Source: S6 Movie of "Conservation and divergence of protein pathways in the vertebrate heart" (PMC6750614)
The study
The authors compare heart proteins of mouse, pig and two frogs (Xenopus laevis, X. tropicalis), and use TALENs to mutate kcp (Kielin/chordin-like protein, a secreted cysteine-rich protein) in X. laevis to test its role in the heart.

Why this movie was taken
To image the ventricle in a living, tricaine-sedated Stage 64 froglet, lying dorsal side down, with a Vevo 2100 ultrasound. The caption calls it a sagittal Doppler ultrasound of a homozygous kcp exon 2 mutant, to be compared with a wild-type movie. Unsure: the printed series name is "f2-29-7-het", which suggests a heterozygote (used as controls in the study), and the text cites this movie for CT. Single panel; the first and last frames are greyscale, with no colour flow overlay. Brightness is echo strength. Depth scale at right, 1 to 10 mm; printed 48 MHz. Traces below have readouts labelled BPM (green) and RR (yellow). Printed counter 1 to 1000, playback 1/8X; frame interval not given.

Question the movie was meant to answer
What do movement and blood flow look like at the ventricle of this froglet, compared with the wild-type movie?

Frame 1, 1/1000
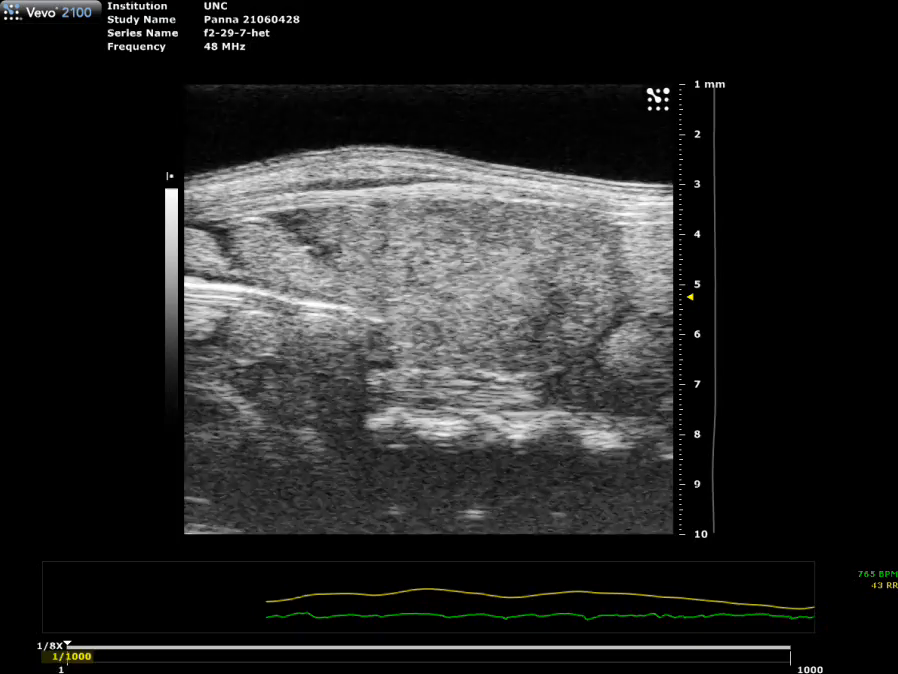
The frog heart pumps with one ventricle: two atria fill it, and it ejects through the conus arteriosus to the lungs, skin and body. Frog ventricles are mostly spongy, with muscle trabeculae that squeeze blood from the spaces between them and limit mixing of the two atrial streams. Kcp is a secreted protein that, in other work, enhances BMP and suppresses TGF-beta signalling (PMC10315795), so its loss could alter how the heart is built. The beat tests the functional result, though this animal's genotype is uncertain (the series name says "het").

The froglet lies belly up, so its layered ventral body wall comes first, at about 2.3 to 3.5 mm. Beneath it, a finely speckled mass reaching about 6.5 mm is probably the heart: mainly ventricle, perhaps with blood-filled atria that look the same. Amphibian blood, with its nucleated red cells, is itself strongly echogenic (PMC9705478), so chambers need not look dark and none stands out here. Dark clefts at the edges may be pericardial space or chamber borders, and the strong echoes at 7 to 8 mm probably come from dorsal tissue or lung.

One still cannot separate systole from diastole, and without a colour overlay it gives no flow direction. The 765 BPM readout is implausible for a frog heart, so rate must come from wall motion.

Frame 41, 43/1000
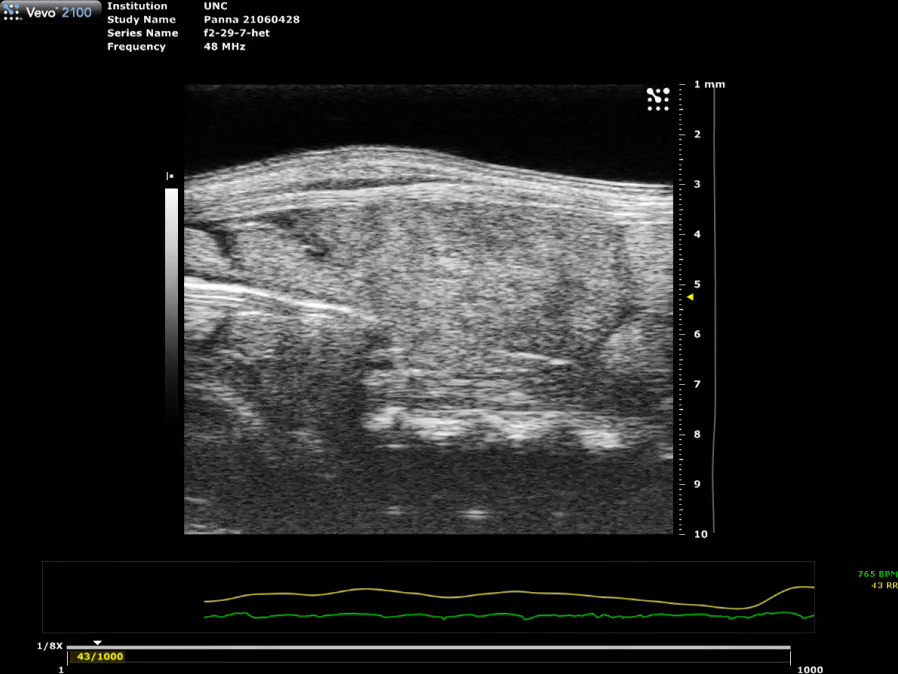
The heart has moved through part of a beat, and the movement is local and deep. The body wall, the bright oblique interface beside the heart and the strong dorsal echoes hold still, so neither breathing nor whole-body movement explains it. The deep border of the mass rises toward the body wall, from about 6.8 mm to 6.6 mm by count 30 and 6.45 mm by 43, where it slows. It brightens into a thin tilted line as it rises, and fine speckle fills the space behind it and the darker zone beside it, so a quick shift is running into a near pause.

The line is probably a smooth wall, pericardium or valve surface that has turned to face the beam. Speckle spreading behind it could be blood entering a chamber on the deep side, such as an atrium, and pushing the wall up; blood entering the spongy ventricle, or tissue rotating into the plane, would look similar. Without colour flow or a repeat, I cannot assign systole or diastole. The rising yellow trace, probably respiration, does not settle it.

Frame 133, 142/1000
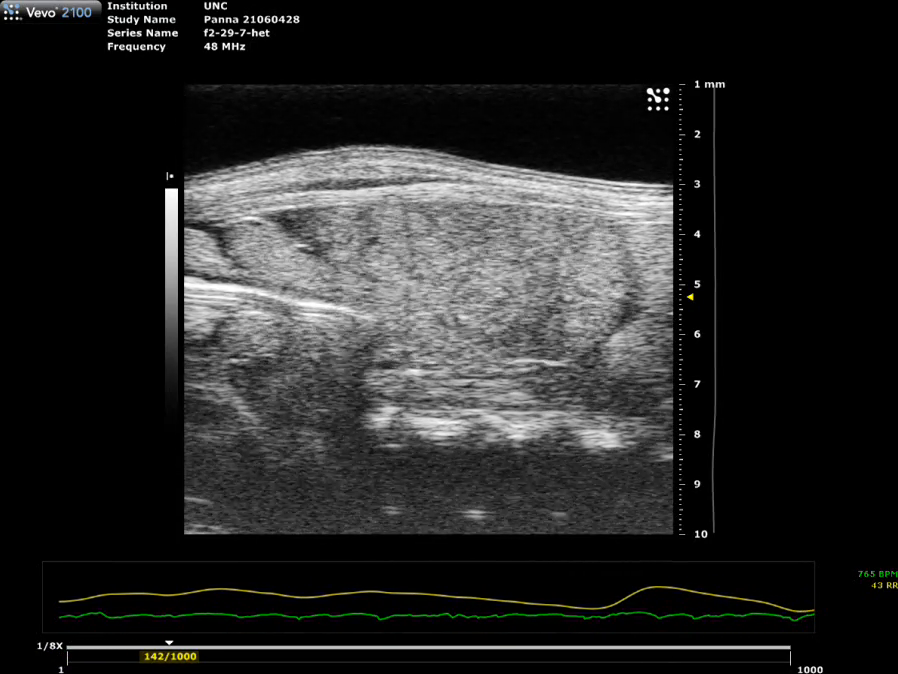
The heart is still changing slowly, with no abrupt squeeze of the whole mass. The dark cleft under the body wall, beside the bright oblique interface, narrows slightly by about count 61, then reopens and is wider by count 142. The deep border rests near 6.4 to 6.45 mm until about count 125, then lies flatter and deeper, near 6.6 mm. So the pause I described at this line continued while the cleft moved.

A cleft opening superficially as the deep border sinks fits a ventricle that shifts or changes shape, perhaps as a neighbouring chamber empties or fills, better than uniform swelling or shrinking. The gradual pace would suit filling, but without the frame interval that is a guess. Inside the mass, a bright streak near 4.5 mm shows from about count 50 to 90 and holds its place, so it is probably a muscle or valve surface facing the beam. The rest of the speckle rearranges into faint curved patterns, possibly red cells moving among the trabeculae, though tissue sliding through the plane could do the same.

The body wall stays still while the yellow trace rises and falls, so breathing is an unlikely driver. Flow direction remains unmeasured.

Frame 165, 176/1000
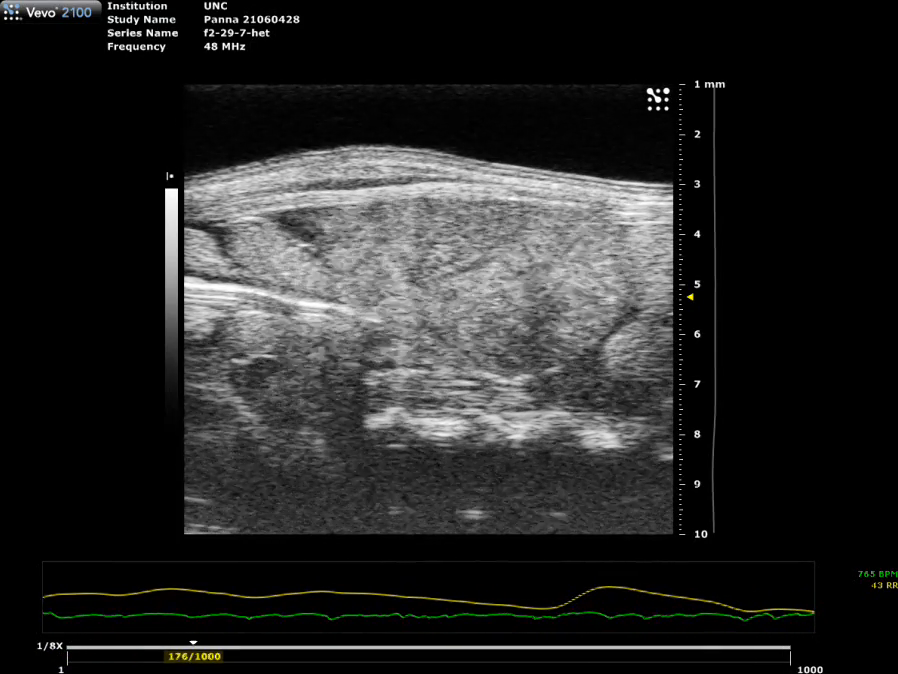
The heart now changes shape faster, mainly along its deep border. The border that kept its place for so long sinks away from the body wall, from about 6.55 mm at count 142 to 6.8 mm by 155 and 6.85 mm by 176, and its line dims as it tilts out of the beam. The speckled space behind it closes as it sinks. By about counts 163 to 172 a fainter edge slopes up from there toward the rounded body beside the heart, probably the same wall continuing round the flank, so the heart's outline is full and convex. The dark cleft curves more clearly around the rounded body, as if two surfaces slide past each other.

If the closing space is an atrium, its contraction could be emptying blood into the ventricle; a ventricle simply turning into that space would look similar. Inside the mass, fine oblique streaks replace much of the even speckle, strongest at count 176. They could be red cells streaming between trabeculae, since scatterers moving during the line-by-line scan smear into streaks, or trabeculae reorienting. The quicker pace suggests a new phase of the beat, but no clear inward movement of the whole outline marks it as systole. The body wall and strong dorsal echoes stay still, so the motion remains local.

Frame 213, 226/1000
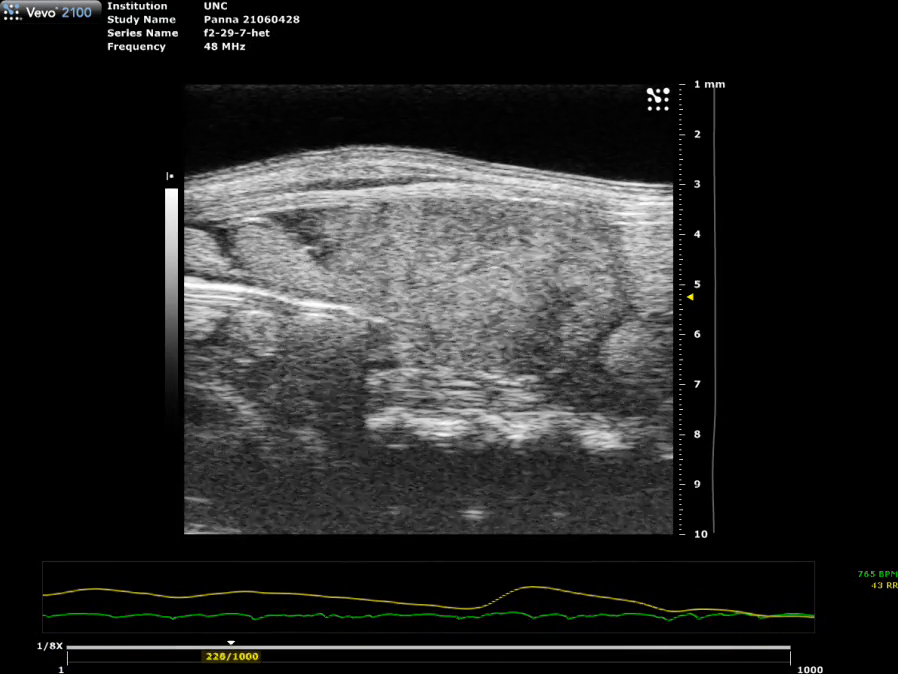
The heart now draws in along its side next to the rounded body. A dark seam appears along that flank by about count 202, and by count 226 the flank has moved inward by roughly 0.1 to 0.2 mm and a gap runs from roughly 4.5 mm down to the cleft over the rounded body, whose domed top is better outlined. The lobe behind this flank loses about a tenth of its echo over the same interval, and the deep dark zone beside it becomes more distinct. If blood is the brighter scatterer here, a lobe that shrinks and dims suggests muscle squeezing blood out, so contraction is a reasonable guess. The superficial border shows no matching inward squeeze, and a neighbouring chamber turning into the plane could also do this.

One oblique band inside the mass holds its place from count 176 to about 219, then fades. That persistence favours trabeculae or a tissue boundary over streaming blood for this band, weakening my earlier flow reading. The small sloping deep edge shortens after about 185 and is only a fragment by about 202, while the deep border lies at its lowest, near 6.9 mm. The body wall stays still, and flow remains unmeasured.

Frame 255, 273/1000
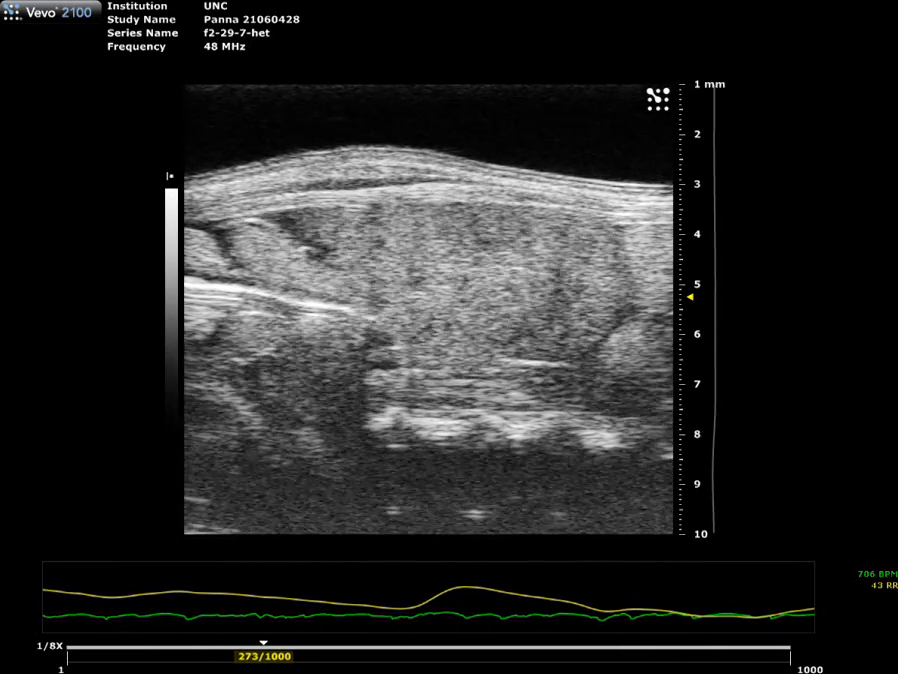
The heart appears to be completing a beat and returning to the state it held near counts 30 to 43. The deep dark zone beside the rounded body stays open until about count 249, then begins to fill with speckle through count 273. Over these counts the deep border rises from about 6.8 to 6.6 mm, toward where it lay before, and brightens into a line again. The rise passes the same level at about counts 22 and 264, so one cycle takes about 242 counts. One repeat makes this provisional, but a recurring local shape change favours heartbeat over drift of the sedated animal.

The oblique streaks give way to even speckle, and the flank seam fades. The speckle returns first behind the rising border, while the lobe beside the rounded body is still at its dimmest. That order fits a chamber on the deep side, probably an atrium, taking in blood before the flank of the ventricle refills. Flow is unmeasured, and tissue rotating back into the plane could look alike. The BPM readout, now 706, still does not match this slow cycle.

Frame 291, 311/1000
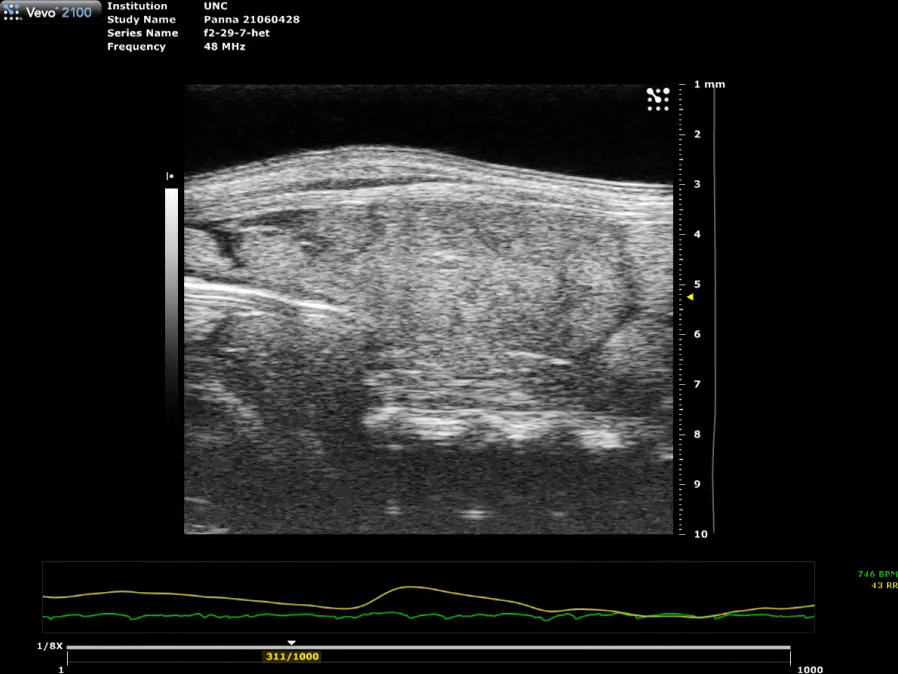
The heart seems to pass through the same early part of its cycle again, which strengthens the provisional beat length. The dark cleft under the body wall narrows from about counts 286 to 292, and the thin deep line rises slightly to about 6.4 to 6.5 mm and tilts. The cleft narrowed near count 61 in the previous cycle, when the line also held a tilt. A second matching landmark supports a cycle of roughly 230 to 245 counts.

Most of this movement is over by about count 298, so a short shift again leads into slower change. Speckle occupies more of the space at the superficial cleft and near the deep edge, as expected if the spongy ventricle is filling, though rotation of the heart could do the same.

A curved dark seam emerges beside the rounded body by count 292 and sharpens by 311. Because a flank seam also appears at this stage, my earlier link between such a seam and contraction is weakened; it may simply be a boundary between chambers, or the pericardial space, turning into view.

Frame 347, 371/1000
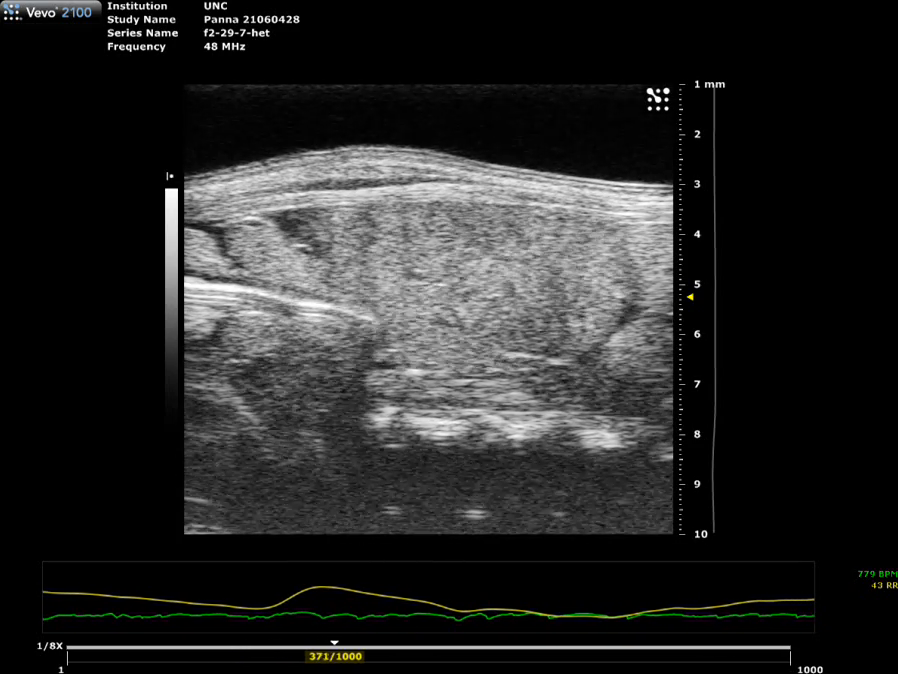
The heart repeats the slow stretch of its previous cycle, and the lobe beside the rounded body now fills out. That lobe brightens by about 6 percent between counts 311 and 341 while its outer border shifts outward by 0.1 to 0.2 mm from its most drawn-in position near count 250. The dark cleft under the body wall reopens from about count 341 and by count 371 reaches deeper, to roughly 4.4 mm. Meanwhile the curved seam along the flank shortens and blurs. The cleft also reopened between counts 61 and 142, so this third landmark fits a cycle of about 242 counts.

A flank that moves outward and brightens as its seam closes suggests a ventricle swelling toward the rounded body as echogenic blood enters, more than one squeezing evenly; tissue turning through the plane remains possible. The deep line stays near 6.4 to 6.45 mm, so that border is again in its quiet phase.

The bright oblique interface itself stays put, but its end beside the heart becomes visible farther inward, to about 5.7 mm. The moving heart probably uncovers it. Flow direction remains unmeasured.

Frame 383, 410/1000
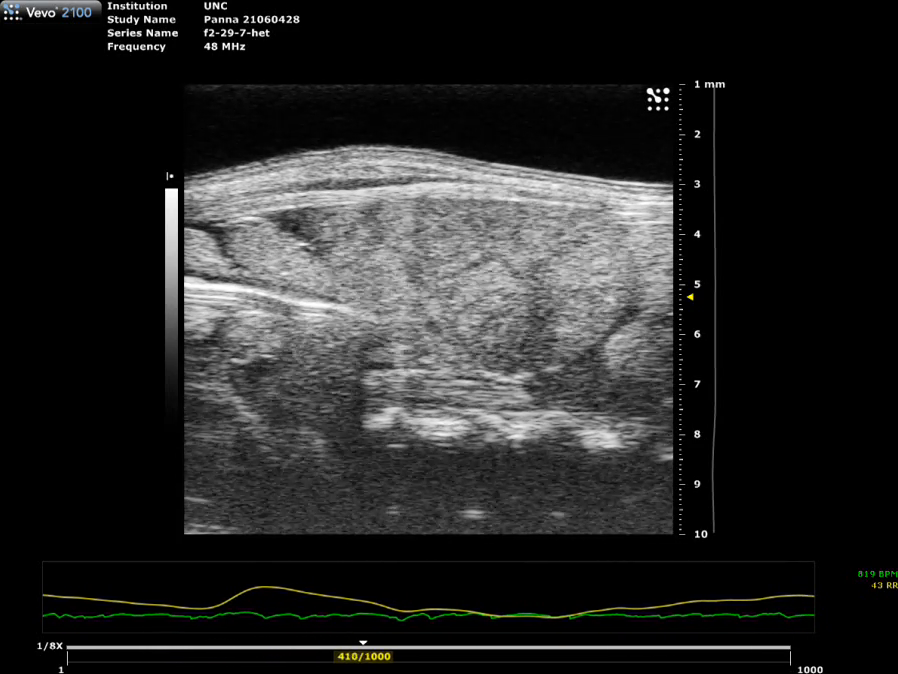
The heart leaves its slow phase and enters the fast one again. The deep border starts to sink by about count 384, reaches about 6.7 mm by 391 and 6.85 mm by 410, and its line dims; a fainter edge then slopes up toward the rounded body by about 403 to 410. The same sequence ran from about counts 142 to 172, so a fourth landmark supports a cycle of about 242 counts and shows that the fast reshaping recurs with each beat.

The speckled space behind the border closes as it sinks, while the lobe beside the rounded body reaches its brightest near 405. An atrium emptying into the ventricle would link the two, just before the ventricle contracts. Inside the mass, even speckle gives way from about count 397 to rounded patches separated by darker bands, while the deep dark zone widens. Muscle bundles drawing together as contraction starts could do this, or trabeculae turning through the plane. The superficial border shows no inward squeeze, so systole stays probable at best.

The inner end of the bright oblique interface fades back again, consistent with coverage by the moving heart. Flow remains unmeasured.

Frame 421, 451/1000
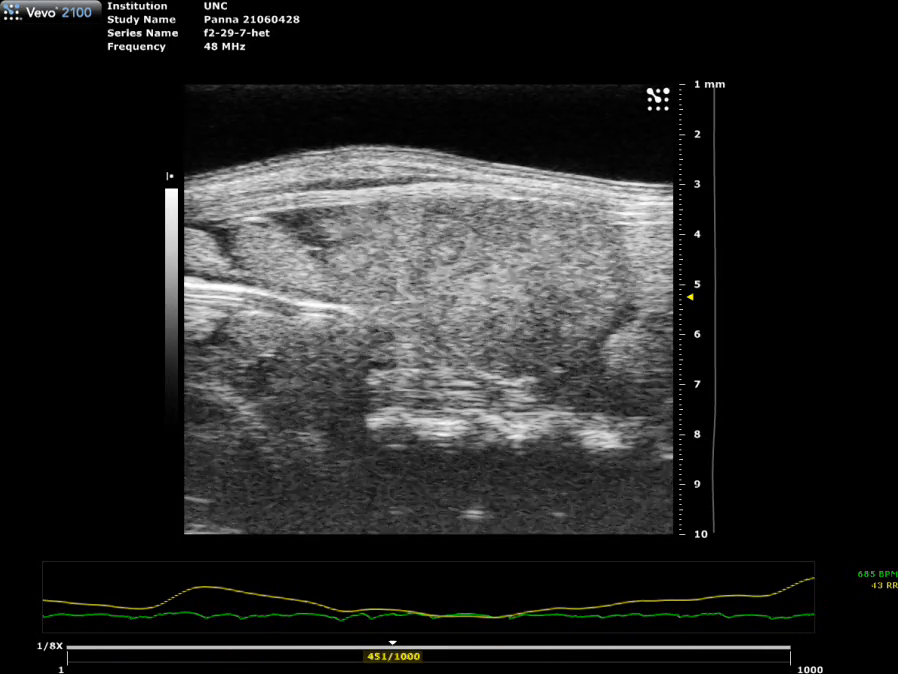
The heart continues the fast reshaping of its beat, and the change now spreads through the muscle mass and flank. The rounded patches and the dark band between them persist to about count 425, then blur into oblique streaks, clearest around 438 to 444, and by 451 into finer, swirling speckle. Contracting trabeculae displacing blood between them could produce this, but so could the spongy wall twisting through the plane.

On the flank above the rounded body, a faint dark seam appears by about count 438 and outlines a convex border at 451, as the flank draws in by 0.1 to 0.2 mm and its lobe loses about a tenth of its echo. The same inward shift and dimming ran from about 176 to 226. The small sloping deep edge shrinks to a fragment by about 444, one cycle of 242 counts after it did so near 202, so the sequence repeats closely. A flank that shrinks and dims with each beat makes contraction the likelier reading here.

The superficial border still shows no inward squeeze, so systole is not settled. The body wall stays still, and flow direction is unmeasured.

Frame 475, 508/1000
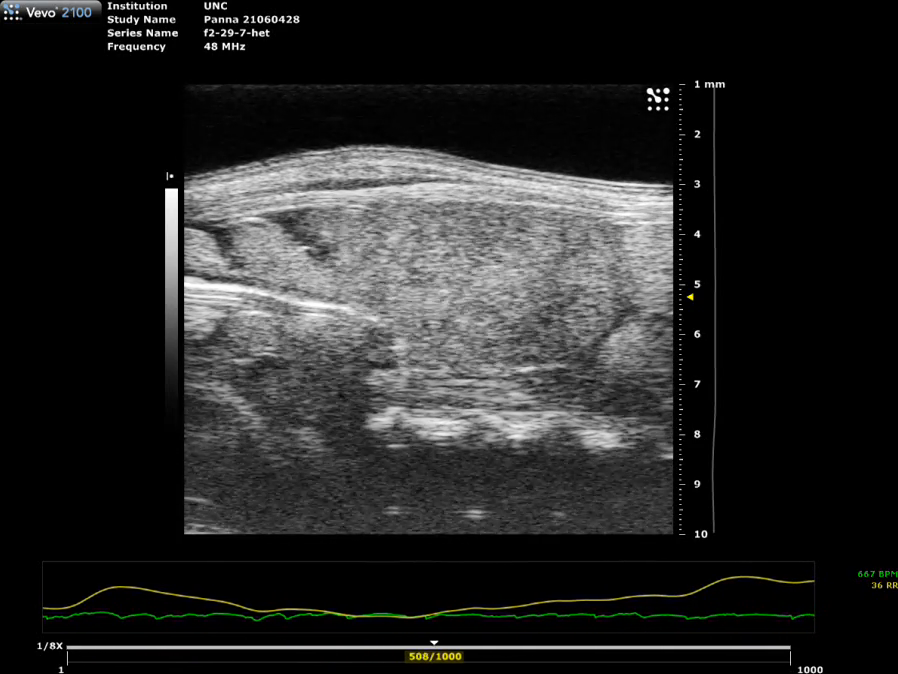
The heart appears to finish another beat and return to its starting shape. The deep dark zone beside the rounded body is widest and darkest at about counts 459 to 480, then fills with speckle through 508, while the deep border rises from about 6.9 to 6.7 mm and its thin line brightens again by about 498 to 508. The same two changes ran from about 249 to 273, and the border's rise follows its predecessor by about 242 counts.

Speckle returns first along the deep border, while the lobe beside the rounded body stays dim. That fits a chamber behind the ventricle, probably an atrium, filling before the flank does and pushing the wall back toward the beam. The heart rotating back into the plane would look similar, and flow direction remains unmeasured.

The superficial cleft sharpens and the inner end of the bright oblique interface reappears from about 470, as the heart probably shifts off it. I had seen this exposure during the slow phase, so it does not mark that phase alone.

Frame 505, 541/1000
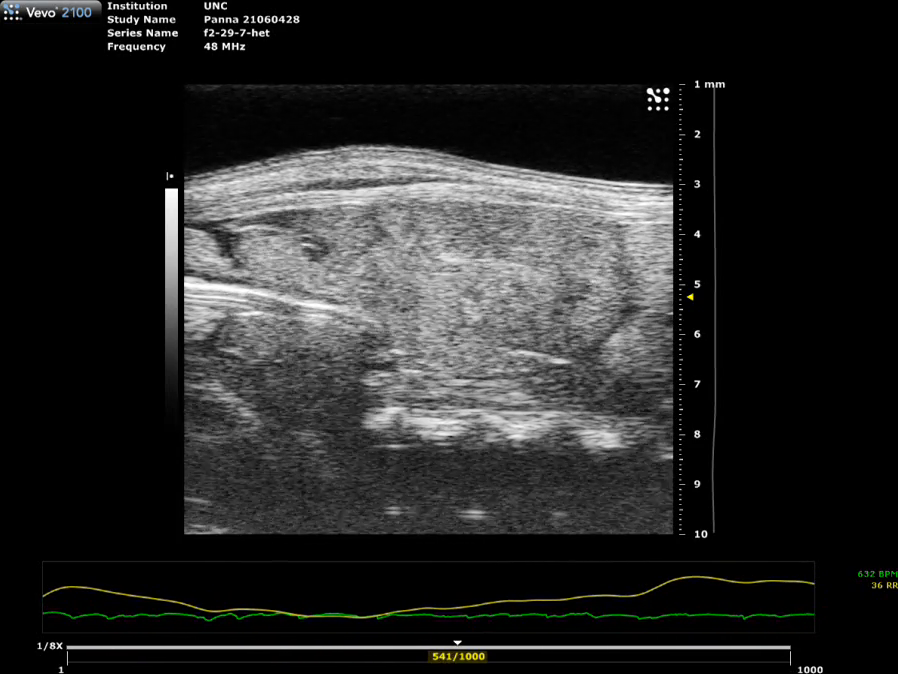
The heart enters the early part of its third recorded cycle, and its movement now shows an order: the deep border shifts first, then the superficial cleft closes. The thin deep line rises from about 6.7 to 6.5 mm by count 523, tilting and brightening, then slows to rest near 6.4 mm. The cleft narrows mainly from about 530, leaving a small dark pocket near 4.2 mm by 541, and the curved seam beside the rounded body sharpens. The same set of changes ran from about 273 to 311, again about 242 counts earlier.

The space behind the rising line fills with speckle before count 523, and the lobe beside the rounded body barely brightens. A ventricle displaced toward the body wall by an atrium filling behind it would explain both, and the cleft closing after it. This weakens my reading of this stage as simple swelling of the ventricle, though some filling could accompany it.

Inside the mass, the bright streak near 4.5 mm returns from about 530, at the same stage as near counts 50 to 90, and persists, so it is probably a trabecular or valve surface rather than streaming blood. Flow remains unmeasured.

